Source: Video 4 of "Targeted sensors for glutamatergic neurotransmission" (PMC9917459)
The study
The authors fuse the fluorescent glutamate reporter iGluSnFR to AMPA receptor auxiliary proteins, intending to direct it to postsynaptic sites, and compare the fusions with the untargeted reporter in HEK cells and cultured rodent hippocampal neurons.

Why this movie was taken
It is the evoked-release recording for one fusion, SnFR-γ2 (iGluSnFR domain, a NETO2 transmembrane helix and Stargazin); a companion movie shows iGluSnFR. The cell is a mouse hippocampal neuron grown alone on a small island of astrocytes, so that it synapses onto itself. The sensor is delivered by AAV under a synapsin promoter. One greyscale channel: sensor fluorescence, brighter when glutamate binds. In these experiments a patch electrode triggers action potentials by brief depolarisations, in trains at 5 Hz, while postsynaptic currents are recorded; the text describes both 5-pulse and 10-pulse trains. Widefield epifluorescence, single panel, 256 × 256 pixels; acquisition for this analysis was 25 frames per second. Scale bar 10 µm. Calcium concentration (0.5, 2 or 4 mM), stimulus times and playback speed are not given for this file, and many frames are duplicates.

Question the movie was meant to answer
Does sensor fluorescence change when the neuron is stimulated, and if so where, over what area and how consistently across repeats?

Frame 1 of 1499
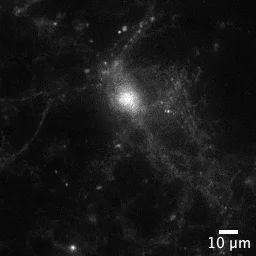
This neuron, grown alone on an astrocyte island, synapses onto itself, so each action potential that runs down its axon should return to its own dendrites as glutamate. Calcium entering the boutons triggers vesicle fusion. Glutamate crosses the cleft within a millisecond, opens AMPA receptors, and is then cleared by diffusion and, in general, by astrocyte transporters. SnFR-γ2 carries its glutamate-binding domain outside the membrane on a Stargazin backbone, which is meant to hold it near postsynaptic receptors. Brief 5 Hz trains will test whether it catches that release, and where.

For now the frame gives a resting map of sensor abundance more than of glutamate. The soma is brightest, probably because it is thick in widefield and holds newly made sensor in ER and Golgi, where released glutamate cannot reach it. Dendrites leave both ends of the soma, and the sensor continues dimly along them and into a fine meshwork beside the cell, so it does reach distal processes. Bright puncta along the upper dendrite and beside the soma could be sensor clustered at synapses, but also trafficking vesicles or autofluorescent debris. Only a brief, repeatable rise at such sites would identify release; a single frame cannot show whether the neuron is firing.

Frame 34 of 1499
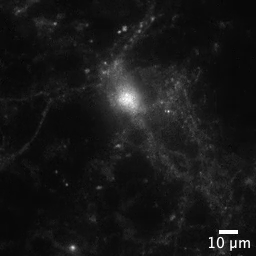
The neuron shows no resolvable glutamate response over this interval. SnFR-γ2 fluorescence along the dendrites, in the meshwork beside the soma and at the puncta stays at its resting level, and the small changes in grain over the soma are noise and compression rather than glutamate binding. Either no train has been delivered yet, or release is too sparse or brief to stand out. Glutamate from a single vesicle leaves the cleft within milliseconds, so a few bound sensors at one synapse could easily be lost in widefield.

The bright puncta along the upper dendrite and beside the soma hold both position and brightness. That makes fast-moving transport vesicles less likely and shows that their brightness is not a momentary glutamate signal; anchored sensor clusters, stationary organelles and autofluorescent debris all remain possible. This steady state serves as a provisional baseline against which an evoked rise can be judged.

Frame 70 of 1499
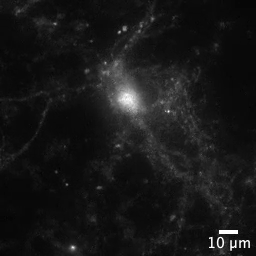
The neuron has begun to release glutamate onto itself. From about frame 42, SnFR-γ2 brightens together in the meshwork beside the soma and along the dendrites, then fades and brightens again every 9–10 frames, with the fourth rise under way at frame 70. A shared, regular rhythm is what a 5 Hz train predicts: each action potential invades many boutons at once, and their glutamate reaches sensor on the neuron's own dendrites. The stimulus marker is not shown, so the pulses are inferred from this rhythm.

The rise is small, only 2–4% of resting fluorescence when averaged over the meshwork, because most sensor there lies away from an active cleft and does not respond. Release is more obvious locally: at frame 70 a spot in the meshwork and the distal part of the lower dendrite are each more than 10% above rest. The isolated puncta just off the upper dendrite do not brighten, so the rise is not a change in illumination, and those puncta are probably debris or sensor with no synapse. Under the pulses, resting fluorescence sinks slowly across the whole field, as bleaching would do.

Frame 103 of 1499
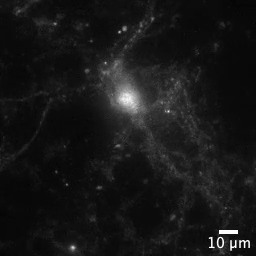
The neuron completes its first train and its synapses fall silent. A fifth and last rise in SnFR-γ2 comes at about frame 80, reaching about 5% over the meshwork, and no sixth follows, so this was a five-pulse train. The signal then halves in about five frames and is back to its resting level by frame 103. If the pulses came at 5 Hz, that is about 0.1 s for the half-fall and about half a second to full recovery.

This return is the clearance phase: with release over, diffusion and, in general, astrocyte uptake remove the glutamate. The fluorescence outlasts free glutamate, though. In other work iGluSnFR signals decay over about 20 to more than 100 ms while transporters clear glutamate in a few, partly because the sensor itself holds glutamate back (PMC7255799). That lag explains why the signal had not reached rest between pulses, so the later rises started from a residue of the earlier ones and a higher peak need not mean more release. The changing texture over the soma is mostly noise.

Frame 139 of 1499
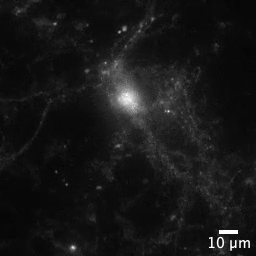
The neuron is at rest between trains. SnFR-γ2 fluorescence in the dendrites and in the meshwork beside the soma stays at its baseline, with no further coordinated rise, and the sharper bright spot over the soma is no larger than the changes in grain seen there before, so it is not release onto the cell body. The complete return after the first train shows that glutamate did not accumulate around the cell, and it gives a clean baseline for the next test.

The sensor's distribution is just as steady: the paired puncta in the meshwork and the row along the upper dendrite keep their places. In other work, Stargazin promotes the diffusional trapping of AMPA receptors at synapses through PSD-95 (PMC6146028). Such exchange could be going on inside a stable cluster without being visible here, so steadiness alone does not show that a punctum is postsynaptic; brightening with the pulses is the better test. The dendrites also keep their outline, with no swelling or beading, so the train left no visible injury.

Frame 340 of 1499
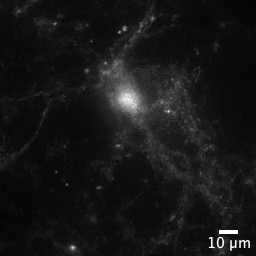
The neuron responds to a second train and is in the middle of a third. SnFR-γ2 rises in five steps from about frame 181 to 219, recovers fully, and starts again at about frame 320; frame 340 falls on the third pulse, with the meshwork about 6% above rest. The trains begin about 139 frames apart, so the stimulus is being repeated on a fixed schedule and the synapses follow it each time.

The third-train rise is concentrated at particular places. At frame 340 the strongest meshwork spot is about 20% above rest, and a meshwork spot nearer the soma, the upper dendrite and the distal lower dendrite are each about 16% above it. These are probably autapses, or small groups of them, on different branches, releasing together because one action potential reaches them all. The paired puncta in the meshwork also brighten, by about 13%, although the brightest change is a few micrometres beside them. Resting fluorescence continues to fall slowly in the soma, the neurites and the background alike, which fits photobleaching and not falling glutamate. The puncta stay where they were, so the visible sensor pools are held in place.

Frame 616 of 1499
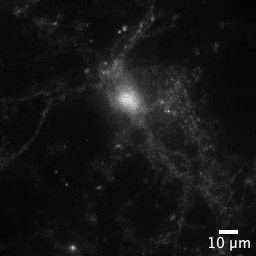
The neuron's synapses keep answering the train: the third train ends, a fourth runs from about frame 459 to 497, and a fifth is under way from about frame 598. The stronger meshwork signal at frame 616 is evoked release at the third pulse. Two small spots there, one of them on the side nearest the soma, are 26–30% above rest, while the meshwork as a whole is up about 7% and the distal lower dendrite about 10%. The upper dendrite rises less than it did in the third train. That variation could reflect release by chance at each bouton, since a synapse may release at one action potential and fail at the next, though noise contributes in single frames.

Brightness at rest is a poor guide to where release happens. The bright isolated puncta off the upper dendrite and the bright cluster below the soma stay flat at this pulse, so they are probably debris, internal sensor or sensor away from synapses, while modest spots in the meshwork respond strongly. The paired puncta change little here. Between trains the signal returns to a baseline that continues to sink slowly.

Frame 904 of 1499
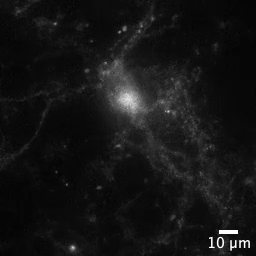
The neuron finishes its fifth train, gives a full sixth at about frames 738–775, and is at the fourth pulse of a seventh at frame 904, with a strong rise. The meshwork averages almost 8% above rest, its two strongest spots are about 34% and 24% up, and the upper dendrite and distal lower dendrite are each about 20% up. Rises this far apart, in the same instant, fit one action potential reaching autapses on several branches; glutamate spreading from a single site would not do this.

The response is patchy even along one process, as expected if glutamate is concentrated in and near active clefts and sensor between them sees little. Over the soma the proportional change is small, apart from a patch on the side facing the meshwork, because much of the somatic signal is probably internal sensor that glutamate cannot reach; the patch could be synapses on the cell body or on neurites crossing it. Between trains each region returns to its falling baseline, so glutamate does not build up from train to train.

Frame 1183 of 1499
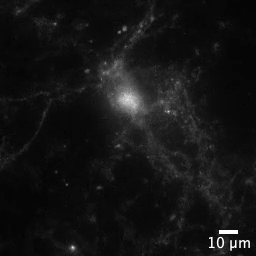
The neuron completes its seventh train, gives an eighth at about frames 1016–1053, and is at the fourth pulse of a ninth at frame 1183. SnFR-γ2 is up about 6% over the meshwork, with the same two spots 31% and 20% above rest and the distal lower dendrite about 16% above it. The lower dendrite and meshwork look a little dimmer than at the start because resting fluorescence has bleached; measured against that falling baseline, they are responding.

The synapses are not visibly tiring. Peaks in the eighth and ninth trains match those in earlier trains, and within a train the later peaks stand slightly higher than the first, chiefly because each starts before the previous signal has decayed. Vesicle supply therefore seems to keep up with five action potentials and to recover in the pause between trains. Sensor fluorescence is an indirect count of release, however: it can saturate close to the release site, and the patch current, which sums receptors at all the autapses, would be needed to rule out modest depression.

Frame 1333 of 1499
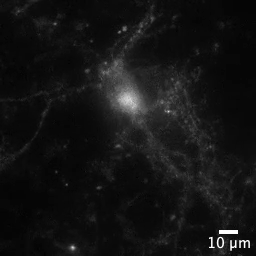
The neuron finishes its ninth train and gives a tenth at about frames 1294–1331, again in five steps. Frame 1333 is just after the fifth pulse, so the crisper processes beside the soma and along the lower dendrite are evoked glutamate signal: the meshwork is about 6–7% above rest and its two strongest spots are about 26% and 14% up. The paired puncta rise by about 12%, while the isolated puncta off the upper dendrite stay flat again.

The tenth response is about as large as the second, so neither release nor the fraction of sensor able to respond has run down noticeably. In hippocampal autapses studied elsewhere, paired-pulse depression deepens as calcium and release probability rise (PMC10230035); the lack of obvious depression here would fit moderate release probability, but the sensor's slow decay blurs successive pulses and the calcium level is not given. The dendrites keep their outlines without beading, so ten trains have caused no visible excitotoxic injury.

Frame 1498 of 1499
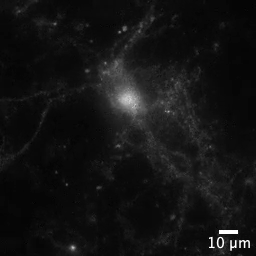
The neuron ends the recording at rest. The tenth response decays soon after frame 1333, SnFR-γ2 returns to its baseline, and no eleventh rise comes at about frame 1433, where the fixed interval would have put one; release stops when the trains stop. The paired puncta look slightly weaker at the close because they are no longer being driven and the sensor has bleached, and the coarser grain over the soma is noise and compression.

Set against frame 1, resting fluorescence has fallen by about a fifth over the soma and by 13–16% over the dendrites and meshwork. Debris-like spots that never respond have dimmed by 19–26%, so bleaching explains the loss without any change in glutamate or sensor trafficking. The distribution is unchanged: a bright soma, sensor in fine processes, and puncta that hold their places. One possible reason the average signal is small is that PSD-95 offers a limited number of sites for Stargazin tails, so surplus sensor outside synapses adds resting fluorescence that does not respond. The movie cannot test this.

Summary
This neuron synapses onto itself, and the movie shows it releasing glutamate onto its own dendrites in ten repeated trains. In each train SnFR-γ2 brightens five times, with 9–10 frames between rises, then recovers before the next. Trains begin about every 139 frames, at roughly frames 42, 181, 320, 459, 598, 738, 877, 1016, 1155 and 1294. If the pulses came at 5 Hz, trains are about 3 s apart and the signal takes about 0.1 s to halve and half a second to reach rest after the last pulse. The companion iGluSnFR movie has the same ten trains of five.

Beneath the responses, resting fluorescence falls by about a fifth over the soma and 13–16% over dendrites and meshwork. Debris-like spots that never respond dim as well, so photobleaching is the likely cause. The dendrites show no swelling or beading.

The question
Yes, fluorescence changes with what is very probably the stimulus; stimulus times are inferred from the five-step, 5 Hz-like rhythm. The change is small on average and stronger locally. Over the meshwork each pulse peaks at about 4–6% above rest, whereas the strongest spots, about 2 µm across, reach 20–34% in single frames.

The responding area runs over more than 100 µm, from the upper dendrite through the meshwork to the distal lower dendrite, and covers about 1,900 µm² in the average of all trains. The soma changes by less than 2%, with one stronger patch facing the meshwork. Empty background, the isolated puncta off the upper dendrite and the brightest debris-like spot do not respond.

The response is consistent: all ten trains produce it, maps from odd and even trains agree closely (correlation 0.92, against about 0 for rest periods), and 39 of 47 responding spots rise in at least eight trains. The trains show no clear run-down. Synaptic currents are not shown, so how the light relates to transmission at each pulse is not settled here.

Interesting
1. Sensor brightness and release do not match well. The bright isolated puncta stay silent, and beside the paired puncta the strongest response lies about 3 µm away, on a dimmer spot. Bright puncta may be debris, internal sensor or clusters without an active bouton. I am confident of the mismatch, less so of its cause. PSD-95 and bouton staining after imaging, with local glutamate application, would separate these.

2. The response is about twice as patchy as in the iGluSnFR movie, and smaller: averaged over a train, about 2.7% of resting fluorescence in the neurites against 6%. This could mean that Stargazin concentrates responsive sensor at synapses, but each movie is one cell, and focus and thickness of the neurites differ. Both sensors in many cells, with a synaptic marker, would test it.

3. Peaks within a train do not shrink. After allowing for the signal left from the previous pulse, each of the five adds a similar amount, which suggests that vesicle supply keeps up. Sensor saturation near release sites could hide depression. Comparing each pulse with the simultaneous current, at low and high calcium, would decide.

